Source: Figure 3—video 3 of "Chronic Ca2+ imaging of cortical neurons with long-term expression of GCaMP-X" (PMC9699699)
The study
The authors culture cortical neurons from newborn mice for weeks, express either the conventional calcium indicator GCaMP6m or a redesigned version, GCaMP6m-XC, and follow spontaneous calcium activity and neuron shape as the cultures age. They also image both indicators in the cortex of adult mice.

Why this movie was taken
It is one of the example recordings from the culture time course. These neurons carry GCaMP6m, delivered by an AAV with the neuron-specific Syn promoter added on the day of plating (DIV 0), and are filmed on day 28 in vitro (DIV 28). No stimulus is described. Green is GCaMP6m fluorescence (488 nm excitation, brighter when calcium rises); the grey background appears to be transmitted light, though the caption does not say so. Single panel, live confocal imaging at 37°C and 5% CO2. The field is 631 × 631 µm (512 × 512 pixels, about 1.23 µm per pixel). Methods give 1–5 images per second; the video plays at 60× speed. No clock or scale bar is visible.

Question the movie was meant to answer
What spontaneous calcium activity, if any, do these neurons show at this culture age, and what is the condition of their cell bodies and neurites?

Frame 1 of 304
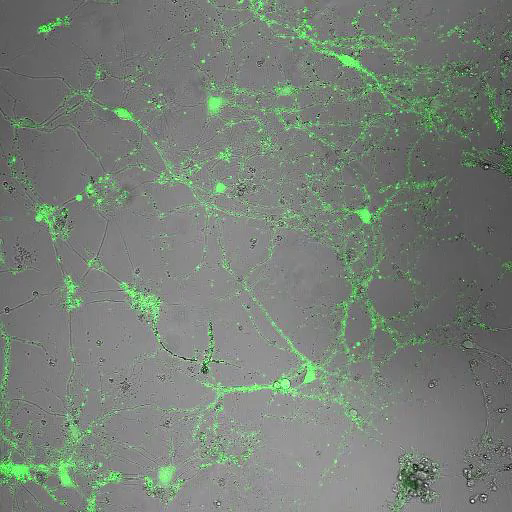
These are cortical neurons from newborn mice, four weeks in culture and expressing GCaMP6m for nearly all that time. In healthy cultures of this age, axons and dendrites form a dense synaptic network. Spikes open voltage-gated calcium channels, synaptic input adds entry through NMDA receptors, and pumps then clear the calcium, so cells commonly flash together in network bursts. GCaMP6m reports this because calcium-bound calmodulin grips its M13 peptide and brightens the attached GFP. That calmodulin can also disturb the cell: earlier work links it to altered L-type channel gating and signalling to the nucleus, the problem GCaMP-X was designed to avoid. The recording asks whether these neurons still fire spontaneously, and how intact they are.

The culture already looks badly degenerated. Only about a dozen clear cell bodies remain, several bright throughout with no obvious dark nucleus, which may mean the sensor has entered the nucleus. A few keep continuous thick processes, but most GCaMP6m-positive neurites are broken into beads and granular trails, with clumps of debris and bare substrate between them. Chronic GCaMP6m toxicity probably contributes, although culture ageing could do the same. One frame cannot separate high resting calcium from heavy sensor expression, nor reveal activity.

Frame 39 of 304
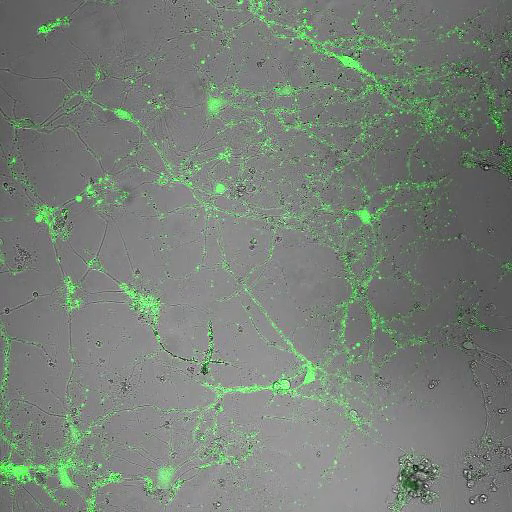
The neurons show no clear calcium event over this stretch. Most bright cell bodies and their thick processes hold nearly steady GCaMP6m signal, and no group of cells flashes together. A few cell bodies dim slowly by several per cent, notably the central neuron with the thick process and a spindle-shaped cell, while the fine neurites keep their signal and one pale cell body brightens slightly. Bleaching would dim them all, so a small change of focus or a slow fall in calcium in those cells fits better.

If the silence is real, it would fit the broken wiring: a spike cannot pass along an axon that has separated into beads, and neurons that lose their inputs lose the excitation that recruits bursts. Alternatively, chronically raised calcium could hold the sensor near saturation, and the brightest cells are clipped in the display, so small rises there would be hidden. The beads and clumps stay in place, with no new swelling or breakage, suggesting that most of the damage preceded the recording.

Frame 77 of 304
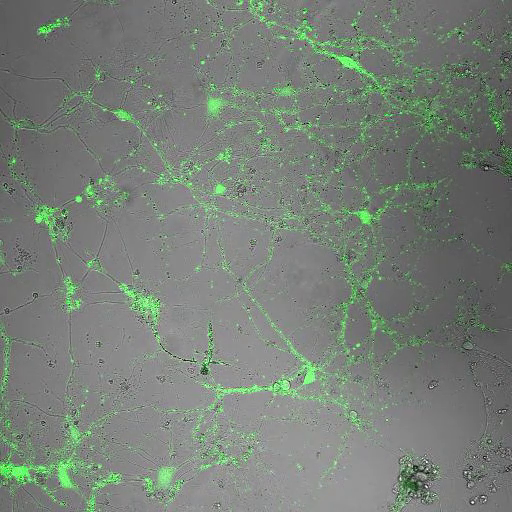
The neurons remain quiet: no cell body or neurite brightens and then decays as it would after a burst of spikes, and no group of cells rises together. This weakens my earlier suggestion that display clipping hides the activity. The fine neurites and the paler cell bodies are not clipped, so a sizeable calcium rise there should show. Saturation of the sensor itself by chronically high calcium remains possible, as do small or very brief transients.

The fine and beaded neurites keep their GCaMP6m signal, while the central neuron and the spindle-shaped cell dim by roughly a further tenth. Loss confined to a few cell bodies argues against general bleaching. Those thicker cell bodies may be drifting out of the focal plane, or their resting calcium may be falling slowly; it is too gradual for clearance after firing. The surviving thick processes and the fragmented trails keep their layout, so degeneration does not visibly advance over this interval.

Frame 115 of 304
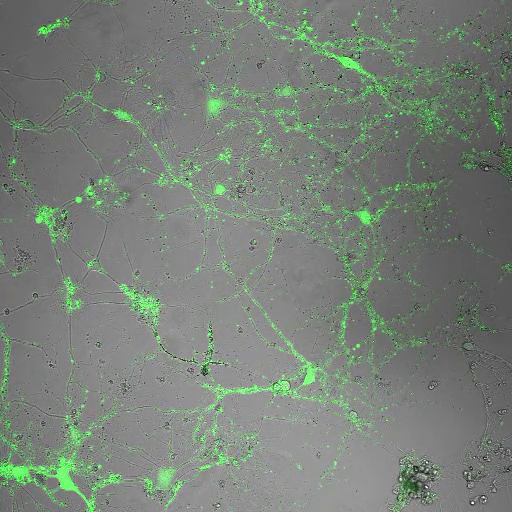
One neuron, in the cluster at the lower-left edge of the culture, now fires a clear calcium event. GCaMP6m starts to rise at frame 98 and spreads through its cell body and several thick processes within about four frames, stays on a plateau to about frame 110, and is still above its starting level at frame 115. The fast rise fits a burst of spikes opening voltage-gated calcium channels, and the plateau suggests that calcium entry continued. The branches of the bright cell beside it stay dark, so this is one neuron rather than the whole cluster.

A second, separate neurite, more than 100 µm to the right, fires on its own. It rises in one step at frame 115, some 17 frames after the first neuron, and its lower end leaves the field, so its cell body may lie outside. An out-of-focus cell body between them, and a process beside the debris clump about 300 µm farther right, also brighten faintly and briefly at frame 102. The remaining cell bodies stay steady, so this is not a culture-wide burst.

The culture is therefore not silent: a few neurons are excitable and their sensor is not saturated. The first neuron's processes light up continuously where they had looked granular, so some apparently broken neurites are still intact.

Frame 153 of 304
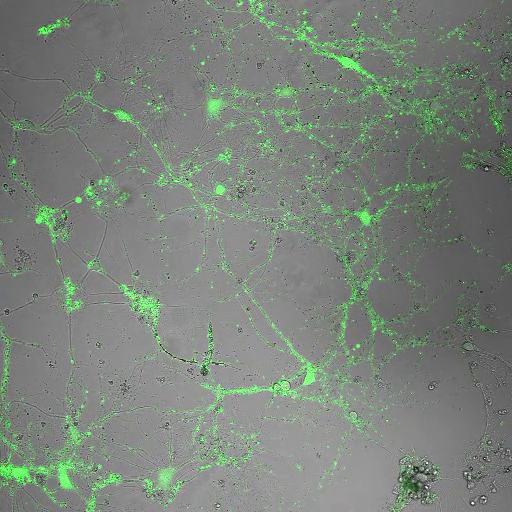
The active neuron is clearing its calcium. GCaMP6m falls smoothly through its thick processes, with no second rise, reaching half height in the cell body and lower process by about frame 124; by frame 153 the process running down from the cell body has nearly vanished. The cell body stays bright, but display clipping may hide much of its fall. The separate neurite to the right peaks at frames 115–117 and recovers much sooner, half down by frame 120 and near rest by about 127, so it belongs to a different cell with a shorter event.

At the stated 1–5 images per second, with one image per video frame, the first neuron's decay since about frame 102 has taken roughly 10–50 s; the 60× playback would imply still longer at ordinary video rates. GCaMP6m usually releases calcium far faster, so calcium entry probably tapered off slowly, or pumps and mitochondria were slow to clear a large load, as a stressed neuron's might be.

The processes look granular again as calcium falls, so a granular look alone does not prove breakage. The out-of-focus cell body and the process beside the debris clump brighten faintly together once more at frame 128, when neither the first neuron nor the right-hand neurite fires. Other cell bodies show no clear response, which suggests weak connections or failed recruitment.

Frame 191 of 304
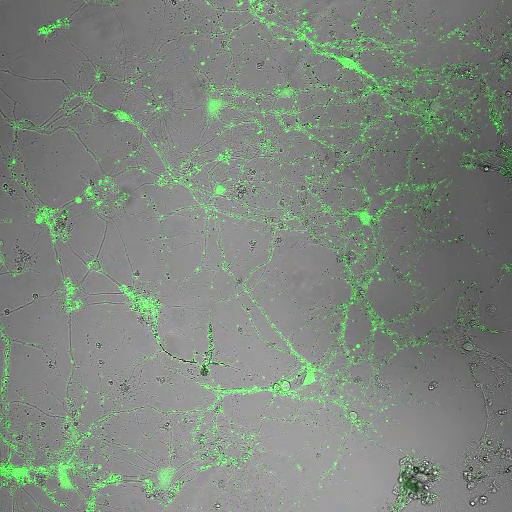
The separate neurite to the right of the cluster fires again. Its GCaMP6m jumps in one frame at 157, about 42 frames after its previous event, is half down by frame 163 and near rest by 170. The central neuron with the thick process brightens faintly in the same frame, by under a tenth, so the two may be synaptically linked or share an input. The step and decay fit a short burst of spikes, and the neurite's granular trail again carries the rise along its visible length.

The neuron that fired first does not join. GCaMP6m in its processes settles at a low, granular level, which shows that it can clear a calcium load and argues against its event being a terminal calcium overload. Activity here is therefore made of cells that mostly fire separately, with little recruitment, as weak or lost synaptic connections would produce.

A pale triangular cell body just above the cluster slowly loses nearly a fifth of its signal. Falling resting calcium, loss of sensor or a change of focus could each explain that. Bleaching is unlikely, because fine neurites elsewhere hold their signal. The beaded trails and surviving thick processes keep their layout, so no new degeneration is visible on this timescale.

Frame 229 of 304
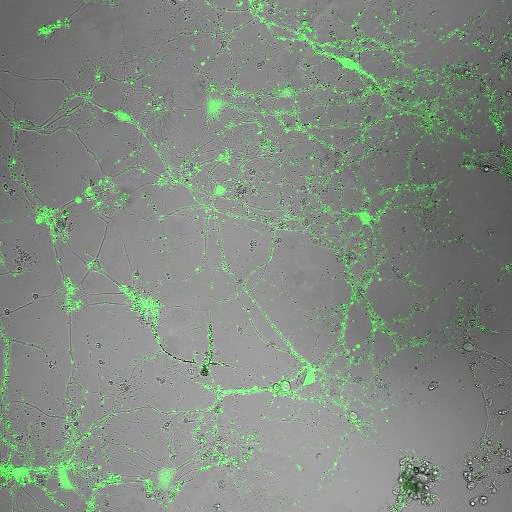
The right-hand neurite keeps firing, now at shorter intervals. It rises at frame 198, about 41 frames after its last event, and again at 215, only 17 frames later; each event is half over within about six frames. The similar size and shape of successive events suggest repeated bursts from one excitable cell that clears its calcium between them. The first neuron keeps low, granular GCaMP6m signal in its processes, and no other cell body clearly rises and decays, so this neurite's firing does not visibly recruit its neighbours.

Bright clumps and beads hold their signal and position. Steady fluorescence there need not mean living, calcium-regulating neurites: dead fragments can retain sensor, held bright by high calcium or as aggregated protein, since GFP resists breakdown. Between some clumps, thin, straight processes carry little GCaMP6m but look continuous in transmitted light. They may be surviving axons with little sensor, so the fluorescent trails alone could overstate how much wiring is lost. Whether they still conduct spikes cannot be told here. No further breakage is evident.

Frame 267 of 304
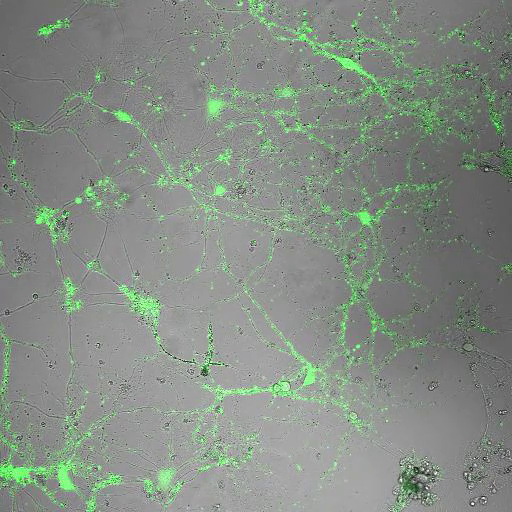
Several surviving neurons now fire together. The right-hand neurite first fires alone at frame 231, 16 frames after its last event. Then, between frames 244 and 245, it rises in the same frame as both neurons of the lower-left cluster, while the central neuron about 300 µm away brightens faintly. The branches of the second cluster cell, dark throughout the first cluster event, light up fully this time, so two separate cells take part. Such simultaneous onset across cells is what synaptic recruitment would produce, although a shared outside input could do the same. The neurites again look smooth and continuous while calcium is high, so they still form intact compartments.

Recovery is uneven. The upper processes are near baseline by about frames 256–258, but the first neuron's lower process is only half recovered at 259. This event lasts roughly half as long in that neuron as its first did, with a briefer plateau and a somewhat faster fall, so permanently slow pumps are unlikely; longer calcium entry or a larger load probably prolonged the first.

The two cluster events began 147 frames apart, and the first neuron recovered between them. Most other cell bodies, especially in the upper half of the field, still show no response, so the synchrony reaches only part of the network. The beaded neurites elsewhere do not visibly change.

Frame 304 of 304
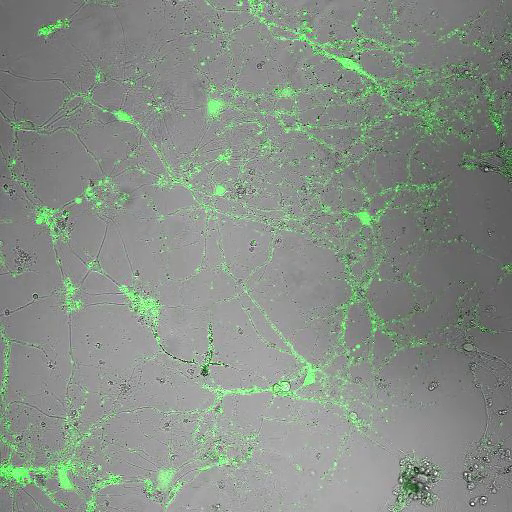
The neurons stay quiet for most of this last stretch, until the right-hand neurite starts another calcium event at frames 303–304, 58 frames after it joined the cluster. GCaMP6m in the lower-left cluster stays near baseline, its processes granular. This says little about whether the cluster has stopped firing: only about 59 frames have passed since its second event began, against 147 between the two, so another pause is expected.

Over the whole movie, clear activity comes from a small group in the lower left: two cluster neurons and a neurite that fires seven times, mostly alone. The central neuron and two other structures respond only faintly, and most other cell bodies never clearly do. Weak or lost connections may explain this, but the silent neurons could also be inexcitable, or hold chronically saturated sensor; saturation is excluded only in cells that responded.

The beads, clumps and surviving processes keep their layout, so the damage probably built up over days or weeks. In a companion recording of GCaMP6m-XC neurons at the same culture age, continuous neurites light up in about 20 bursts across the field, so age alone need not produce this state. That fits chronic GCaMP6m toxicity, though one field of each cannot prove it.

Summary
Cortical neurons open voltage-gated calcium channels when they spike, then pump the calcium out. GCaMP6m brightens while its calmodulin holds calcium, so firing should appear as a rise and decay. In healthy networks of this age, synapses commonly spread such events among many cells.

Here the network was already badly degenerated at frame 1, with few clear cell bodies and many beaded neurites. No event was visible until frame 98, when one neuron in the lower-left cluster lit up; it was half recovered by about 124 and largely cleared by 153. A separate neurite to its right fired at frames 115, 157, 198, 215, 231, 245 and 303. At 245 it rose together with both cluster neurons, and the central neuron brightened faintly; the upper processes recovered by about 258 and the first neuron's lower process later. Two other structures brightened faintly at 102 and 128. Most other cell bodies never clearly responded. The damage did not visibly advance, so it largely preceded filming.

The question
The movie answers partly. Spontaneous activity persists but is mostly sparse, local and poorly coordinated: one neurite fires repeatedly, two cluster neurons fire once or twice, and only at frame 245 do several cells rise together. No burst covers the field. In the companion GCaMP6m-XC recording of the same age, by contrast, about 20 bursts cross the field. Condition is poor: frame 1 already shows few clear cell bodies, beaded neurites, debris and bare substrate, and frame 304 shows the same layout. A few thick processes survive.

The other neurons' silence is less certain. They may be disconnected, inexcitable or holding saturated sensor, and display clipping or brief transients could hide activity. Earlier work found GCaMP6f filling nuclei by about three weeks of viral expression, and apoptosis signals in over 60% of neurons at day 10 [PMC5904127]. Chronic GCaMP6m toxicity fits, but single fields, without uninfected neurons, cannot establish the cause.

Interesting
1. The active cluster's processes look granular at rest but smooth when calcium rises. Dim cytosolic sensor may sit around bright aggregates or organelles, so resting GCaMP6m exaggerates breakage. The change is clear; the explanation is moderately likely. A calcium-insensitive red fill would show true continuity.

2. The right-hand neurite's intervals shorten from about 42 to 14 frames before it fires with the cluster, then lengthen to 58. It may be a rhythmically bursting cell whose input helps trigger the others, or all may follow an unseen source. The timing is clear; the link is a guess from one shared event. Paired patch recording with glutamate receptor blockers would test it.

3. Thin, straight processes with little GCaMP6m look continuous in transmitted light, and a weakly labelled cell body at the lower right keeps long, smooth processes. Low-expressing neurons may be spared, although some processes could be glial. Confidence is low to moderate. Neuronal tubulin and GFAP staining would identify them, and virus titration would test whether damage follows sensor dose.

